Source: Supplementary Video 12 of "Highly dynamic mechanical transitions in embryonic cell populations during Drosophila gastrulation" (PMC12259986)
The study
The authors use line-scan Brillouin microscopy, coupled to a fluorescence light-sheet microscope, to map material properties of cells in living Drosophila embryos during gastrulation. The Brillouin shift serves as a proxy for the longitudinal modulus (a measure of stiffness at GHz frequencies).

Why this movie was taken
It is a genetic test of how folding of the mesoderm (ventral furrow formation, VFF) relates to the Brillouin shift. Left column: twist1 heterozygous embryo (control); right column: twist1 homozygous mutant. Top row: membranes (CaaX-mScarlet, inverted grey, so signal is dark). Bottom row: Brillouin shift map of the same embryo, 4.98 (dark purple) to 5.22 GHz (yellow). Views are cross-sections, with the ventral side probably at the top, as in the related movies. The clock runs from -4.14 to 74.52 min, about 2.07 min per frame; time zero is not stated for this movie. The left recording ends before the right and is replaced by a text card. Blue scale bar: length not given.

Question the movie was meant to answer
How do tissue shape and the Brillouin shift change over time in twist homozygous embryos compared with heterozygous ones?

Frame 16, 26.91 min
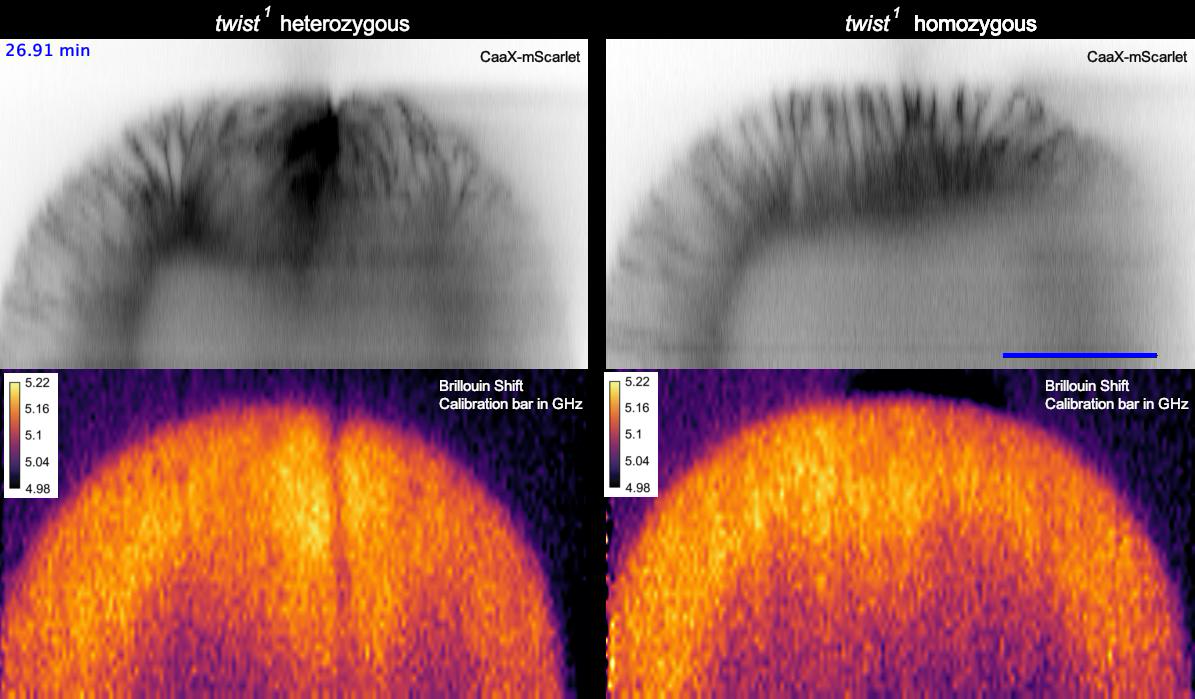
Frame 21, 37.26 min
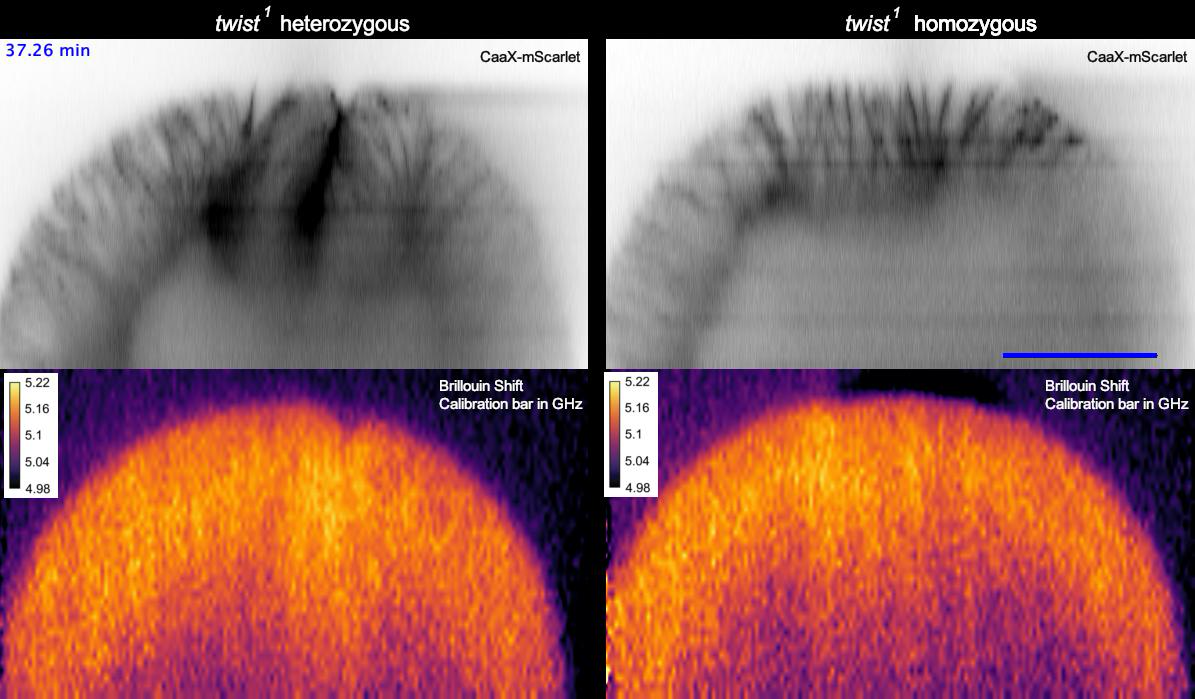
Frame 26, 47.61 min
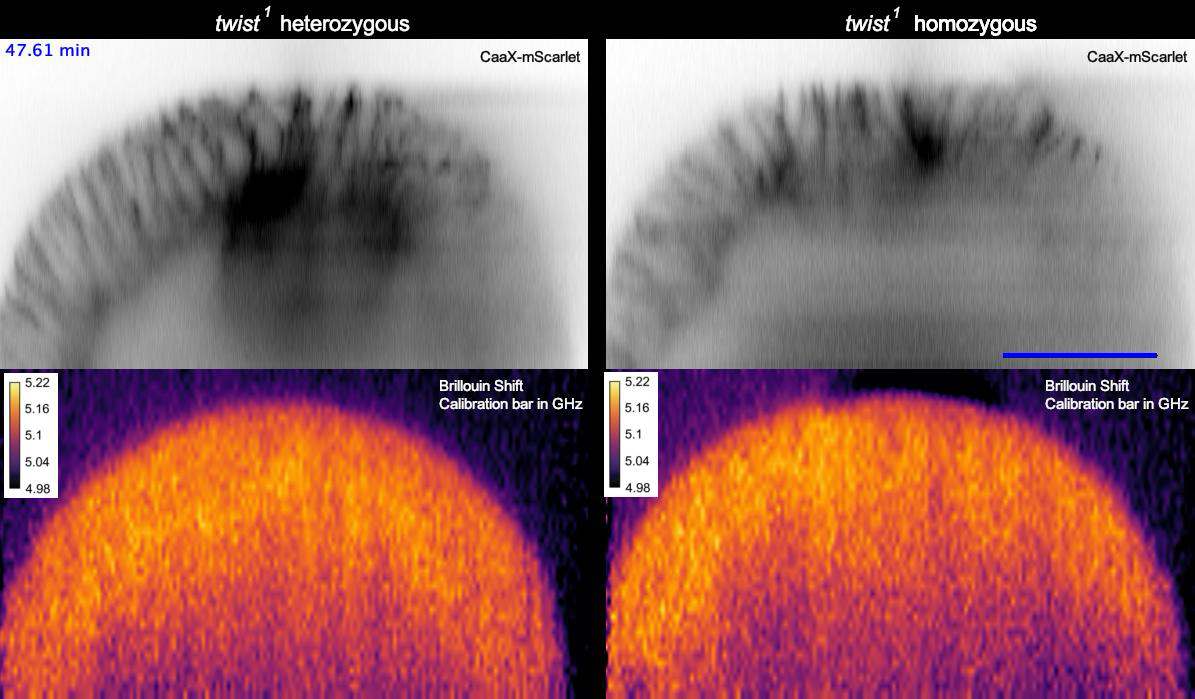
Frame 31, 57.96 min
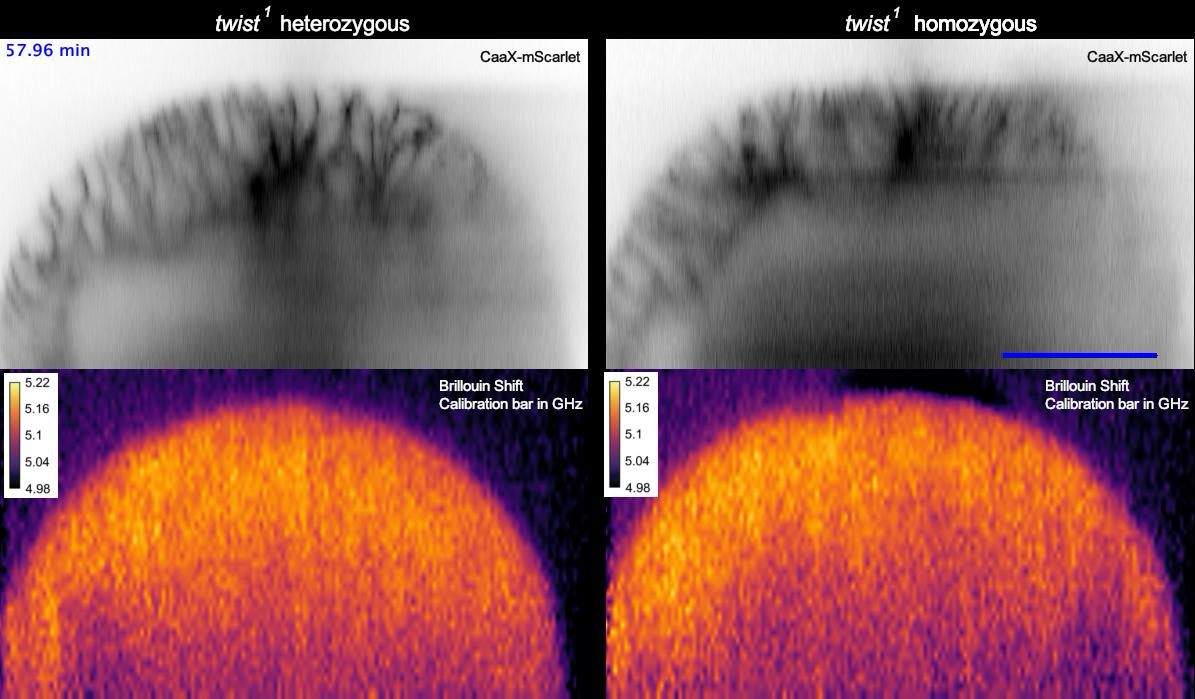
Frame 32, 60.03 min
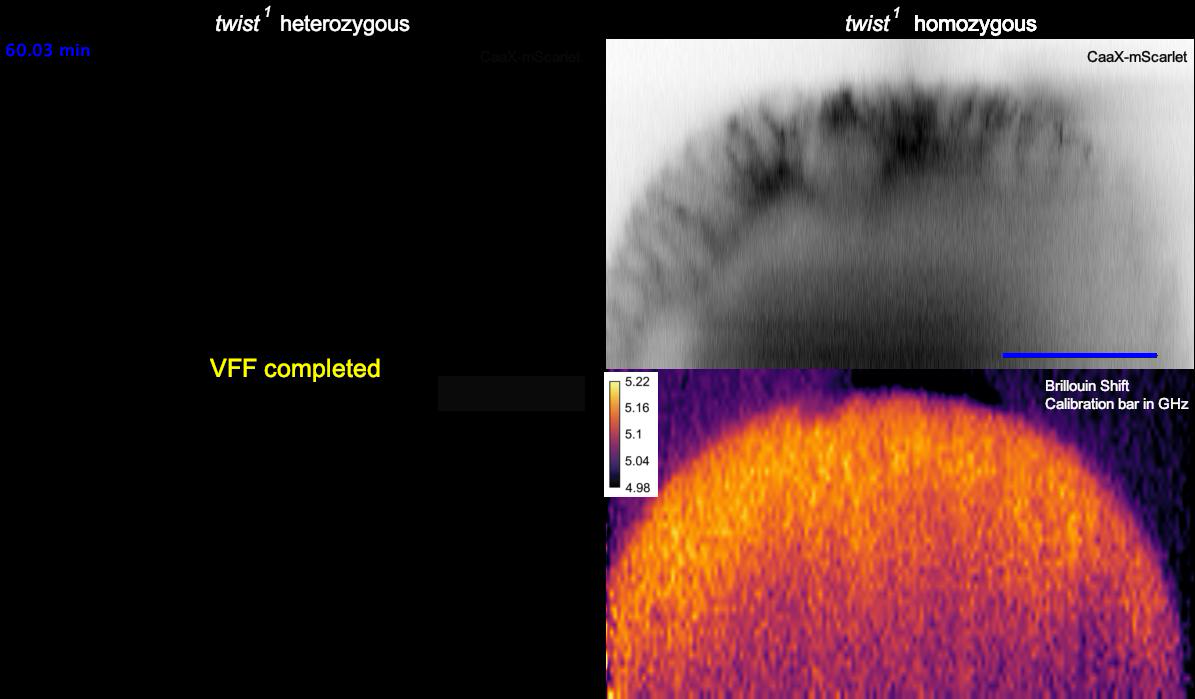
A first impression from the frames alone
A margin-like basal convergence forms without a furrow but does not travel toward the midline. Seen: the heterozygote's basal convergence is recognisable from about 19 min and moves steadily inward as the mesoderm sinks. In the homozygote a similar convergence appears at 31-33 min at nearly the same distance from the midline, then stays there for roughly half an hour. Inference: basal wedging at the probable ectodermal margin may not need mesodermal apical constriction, whereas its inward travel may. The roughly 12 min delay would fit slow compression by ectoderm, which is known from other work to move ventrally in snail twist double mutants. It is away from the strip of stronger fluorescence, so that artefact does not explain it. Relative embryo timing and cell fate are unknown.

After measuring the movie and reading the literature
Mesoderm edges still pinch in twist mutants
In the one twist mutant fly embryo filmed, cells pinch at their inner ends on both sides of a strip about as wide as the normal mesoderm, then move inward late and only part of the way, around a small late fold.

During normal fly gastrulation the mesoderm folds in, and cells at its two edges narrow at their inner ends. The first reader saw such a basal convergence on one flank of a twist homozygote and thought it formed without a furrow, at the normal distance from the midline, and stayed still. Only one homozygote was filmed, no fate marker was used and nothing was perturbed, so what follows is about position and movement in that embryo; cause is untested.

The convergence is real. It is faint from about 21 min and clear at 31-35 min, against 17-20 min in the heterozygote. A second one lies on the other side, and the midline lies between them, not under the bright strip. The sign change of apical flow (x 230-250), the convergence midpoint, the late dent (205-224) and the authors' ellipse (near 230) agree within about 45 px; the strip is near 305-310. From this midline the convergences are 26-27 um away at 33 min, not about 42.

They also travel. The half-gap drops to 22-23 um by 41 min in 24 of 24 settings, with or without the strip removed, and an independent apical track falls from 27.1 to 21.9 um by 56 min, then stays there. The heterozygote closes to 17-18 um by 54 min. So the late stall is real but follows partial travel. Before 29 min and after 58 min the basal measure depends on settings. A small furrow does form, as the paper says.

The 'margin' idea gains support. In frame 1 the cells above the convergences were 85-90 um apart, like the heterozygote (about 90) and the authors' mesoderm mask in Video 3 (92). In Video 3 the dark basal points sit at the mask edge, and paired convergences appear in Video 1 and the PBS control. Against it, I count only 12-14 membranes between the origins rather than about 18, though the heterozygote gives the same count.

The causal idea is weaker. Ectoderm moves ventrally, less far, in snail twist embryos and shortens in snail mutants, so a late push is plausible. But twist mutants keep some apical constriction, and rolling after 45 min adds to the stillness on the left.

Supplementary Fig. 3c shows the structures unnamed; Fig. 4 has no twist panel. This is a modest extension of known ectodermal behaviour. Next step: a sim or snail reporter in several twist embryos, measuring the half-gap from a marked midline.

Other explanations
1. Edges of the cells engaged in the small twist fold, not a fate boundary (0.2). For: the ellipse in Supplementary Fig. 3c spans roughly from one convergence to the other, fewer cells are engaged, 12-14 membranes counted. Against: strip began 85-90 um wide; the heterozygote gives the same count with the same counter; convergences precede the dent by about 25 min.

2. Fluorescence artefact (left 0.03, right 0.1). For: static strip near 305-310; the raw right track ends there. Against: subtracting the early static profile still gives the right convergence at 333 then 320 px in 33-41 min, and a shrinking half-gap in 12 of 12 settings; membranes visibly fan into it.

3. Stillness due to rolling or drift (0.15 as main cause). For: apical tracks near the midline shift left 15-20 px after about 45 min, masking inward travel on the left. Against: half-gap is independent of translation and the apical half-gap also plateaus.

4. Different cells pass through a fixed site (0.1). For: basal cells were not tracked; left error 6-8 px. Against: apical origins agree across 9 window settings.

5. Simple developmental delay (0.1). Against: the gap has not closed 40 min later. Stage alignment is unknown.

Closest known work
Nearest opened: PMC4846315 (passages). In snail twist double mutants lateral tissue moves ventrally from about 6 min over a reduced distance. Same: reduced ventral movement without normal invagination. Differs: double mutant, ventral fate lost, no furrow; passages read do not describe margin convergence. What is left as new: paired basal convergences at a mesoderm-wide spacing in a twist single mutant, closing to about 22 um and stopping.

PMC8896829 (passages): in snail mutants ectoderm shortening and ventral movement proceed without a furrow; tissue volume measured, not margin shape.

PMC9081377 (passages): lateral ectoderm assists mesoderm invagination; different perturbation.

PMC3325263 (passages): force analysis including ectodermal basal constriction; not twist.

PMC9187723 and PMC7054018 (passages): no match in the passages returned.

Leptin and Grunewald (twist phenotype), cited by the source, could not be opened and may already show this in fixed sections.

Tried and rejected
Structure-tensor kymograph: too noisy in the homozygote. First notch detector locked on to on-screen text near x 432; the restricted one finds the heterozygote furrow at 326-349 (positive control), and homozygote values below about 10 px are noise. First tracking script failed, fixed in a check. Long forward tracks of separate cells merge near the midline after about 35 min, so origins use back-tracks from 31 min. Single-setting half-gap of a check before 29 min withdrawn after a check (right track was on the strip). Wide search bounds in the heterozygote sometimes lock on to other edges (raw: gap shrinks in 10 of 12; strip-removed 12 of 12). The first-to-last-third changes for the homozygote (-7.9 and -13.7 um) include the unreliable early frames and are not used. The panel-centre midline was rejected.

